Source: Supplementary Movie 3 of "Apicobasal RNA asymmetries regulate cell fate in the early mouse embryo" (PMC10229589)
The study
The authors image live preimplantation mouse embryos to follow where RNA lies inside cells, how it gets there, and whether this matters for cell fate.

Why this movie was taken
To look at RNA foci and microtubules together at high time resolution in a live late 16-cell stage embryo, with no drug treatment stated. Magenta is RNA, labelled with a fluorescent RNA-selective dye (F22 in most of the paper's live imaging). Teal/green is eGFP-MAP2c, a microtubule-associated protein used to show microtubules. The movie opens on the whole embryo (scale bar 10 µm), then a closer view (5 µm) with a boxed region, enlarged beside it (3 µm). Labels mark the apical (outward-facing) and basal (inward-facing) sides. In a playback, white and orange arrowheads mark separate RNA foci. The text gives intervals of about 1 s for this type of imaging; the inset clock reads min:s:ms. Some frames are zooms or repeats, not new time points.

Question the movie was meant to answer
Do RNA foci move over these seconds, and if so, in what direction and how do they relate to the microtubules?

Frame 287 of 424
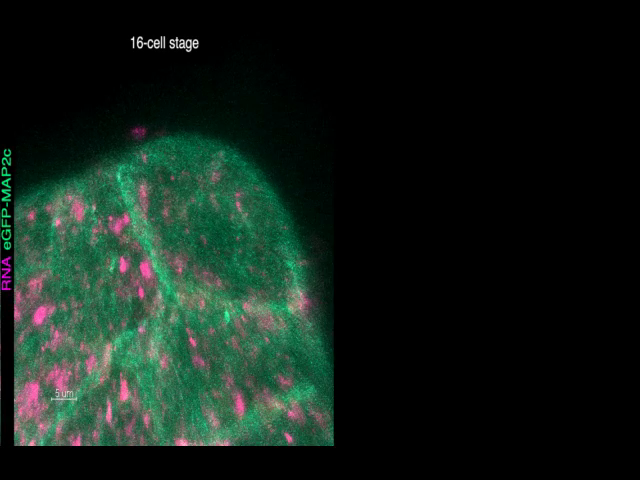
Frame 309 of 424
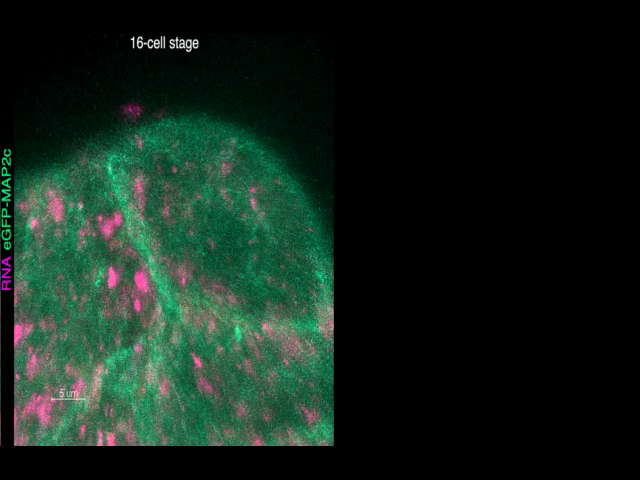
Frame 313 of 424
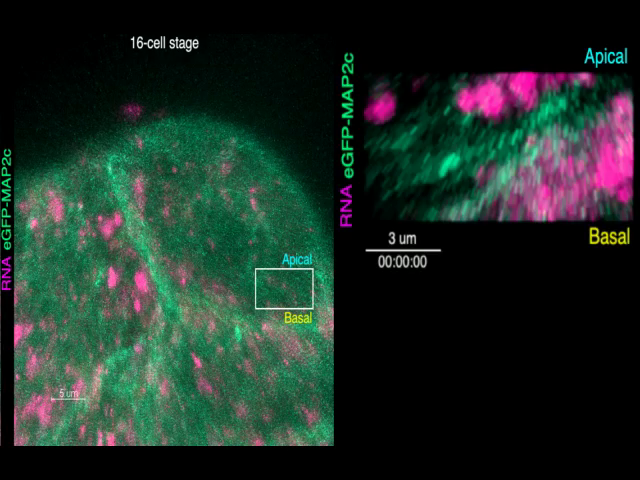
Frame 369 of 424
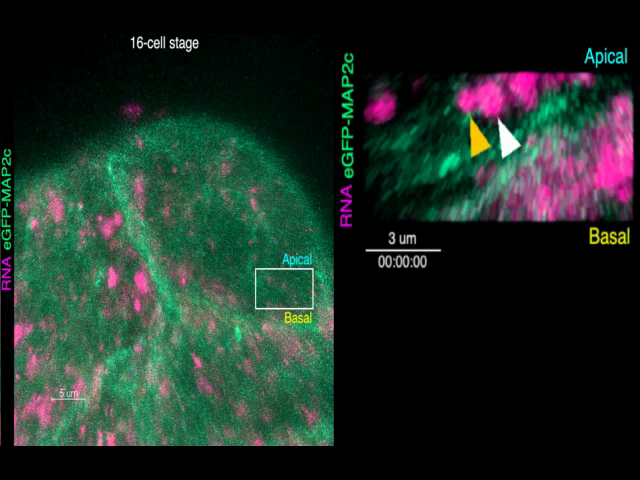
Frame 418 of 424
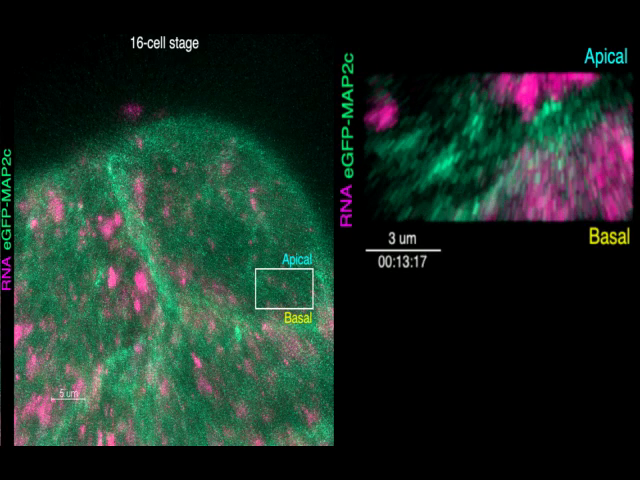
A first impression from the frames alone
Two unequal RNA foci travel as a coupled pair whose axis turns into the direction of travel. Seen: the pair leaves the cluster between 0 and 1.46 s. The foci stay roughly 1 µm apart, still touch at 1.46 s, and their axis tilts from nearly level with the region's apical edge toward the heading by 2.92 s. The smaller focus leads. Inference: independent motor-driven cargoes would usually drift apart, so steady spacing suggests one dumbbell-shaped body, such as an organelle with two RNA-rich lobes, or two foci on one carrier or curved track. If so, the unit of RNA movement may be an organelle and not a free granule. Local flow could also keep them together.

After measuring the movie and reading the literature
Two RNA spots travel together in line
In one event in one live mouse embryo cell, a smaller and a larger RNA spot leave a cluster and travel about 3 micrometres together with a nearly steady gap, but without a marker for organelles it cannot be said whether they are one body, two tethered bodies or two cargoes in file.

First, what could not be tested. Whether the two foci are physically joined needs an organelle label on this pair, depth information and more pairs. None is available. Everything below rests on one author-selected event in one cell.

Outer cells of the 16-cell mouse embryo move RNA inward, and the paper proposes that lysosomes pull it along microtubules. In Movie 3, two marked foci leave a cluster together. In four images where both can be fitted, their gap is 0.83-0.96 µm, consistent with no change, while each travels about 3 µm with the smaller in front. Their steps match: 1.37, 1.15, 0.57 µm for the leader and 1.28, 1.17, 0.66 for the follower. A neighbouring focus moves at most 0.13 µm per step and microtubule texture under 1 px, so the field is not flowing.

The turning claim is weaker. The movie is stretched vertically about 1.4-fold relative to Fig. 2e. After correction the axis lies 2, 3, 17-18 and about -8 degrees from the preceding heading. The pair starts nearly end-on and follows a curve, with one image clearly off; it does not swing round from broadside. The movie and figure also disagree on clock and scale, so speeds are uncertain up to twofold.

Does steady spacing mean coupling? In a simulation of independent cargoes, the gap stays this steady in 1-3% of runs if step speeds vary by 20-30%, but in 11-30% if they vary by 5-10%. Real variation is unknown here. The follower also passes within 0.24 µm of the leader's path, as two cargoes in file would. Other measurements go against a rigid body: the leader dims more than the follower, and the gap in Fig. 2e appears to shrink from about 1.15 to 0.9 µm. The saturated first image gave a 1.94 µm gap by one method and about 0.8 by another. I put coupling at about 0.5 and cargoes in file at about 0.4; the cause stays open.

No repeat was obtained. Movie 4 is too coarse for my detector. In Movie 6, two touching RNA lobes separate within about a second.

Fig. 2e shows this same event and the movie legend calls the foci separate. The Results and supplementary legends do not measure spacing or coupling. Lysosome-borne RNA is known from this paper and from neurons and U2OS cells (PMC6890474). What is left as new is a measurement of one published pair.

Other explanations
(1) Two cargoes in file on one curved microtubule or bundle, about 0.4. For: follower passes within 0.01-0.24 µm of the leader's path, foci labelled separate by the authors, steady motor speeds give steady gaps by themselves. Against: shared slowing, but over only 3 steps, and both are then beside the reference focus, which could hinder both.
(2) Local flow, or one moving filament carrying both, about 0.08. Against: reference focus and microtubule texture nearly still; a single filament is unresolved.
(3) Display or matching artefact for the co-movement itself, about 0.02. It matches Fig. 2e and the size order is kept. The size of the axis turn is inflated by stretching.
Different depths cannot be excluded: Methods describe a single 1 µm plane for this type of imaging.

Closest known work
Nearest: PMC10229589 (source, opened): displays this same event and shows lysosome-led RNA transport; pair spacing, joint steps and axis are not measured in the text read. PMC6890474 (opened in passages): RNA granules hitchhike on lysosomes through annexin A11 in U2OS cells and rat neurons; different cells, no measured pair of RNA lobes in passages read. PMC6333918 (opened in passages): RNA granules on late endosomes in axons. PMC11913445 (abstract only): endosome-lysosome assemblies in mouse oocytes, no RNA. Left as new: only the measurement of spacing, joint slowing and axis for one published pair. Tandem or dumbbell searches gave no direct match, which is a limited search.

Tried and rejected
Axis swinging from broadside into the heading: not supported; it starts near the heading. Field-wide flow or drift: rejected. Bleaching as cause of dimming: not supported, reference near steady. Bridge: undecidable with overlapping blur. Movie 4 statistics: two loose hits were not coherent pairs on viewing and the strict detector is blind. The t=0 saturated red fit was replaced by the blue-channel peaks.

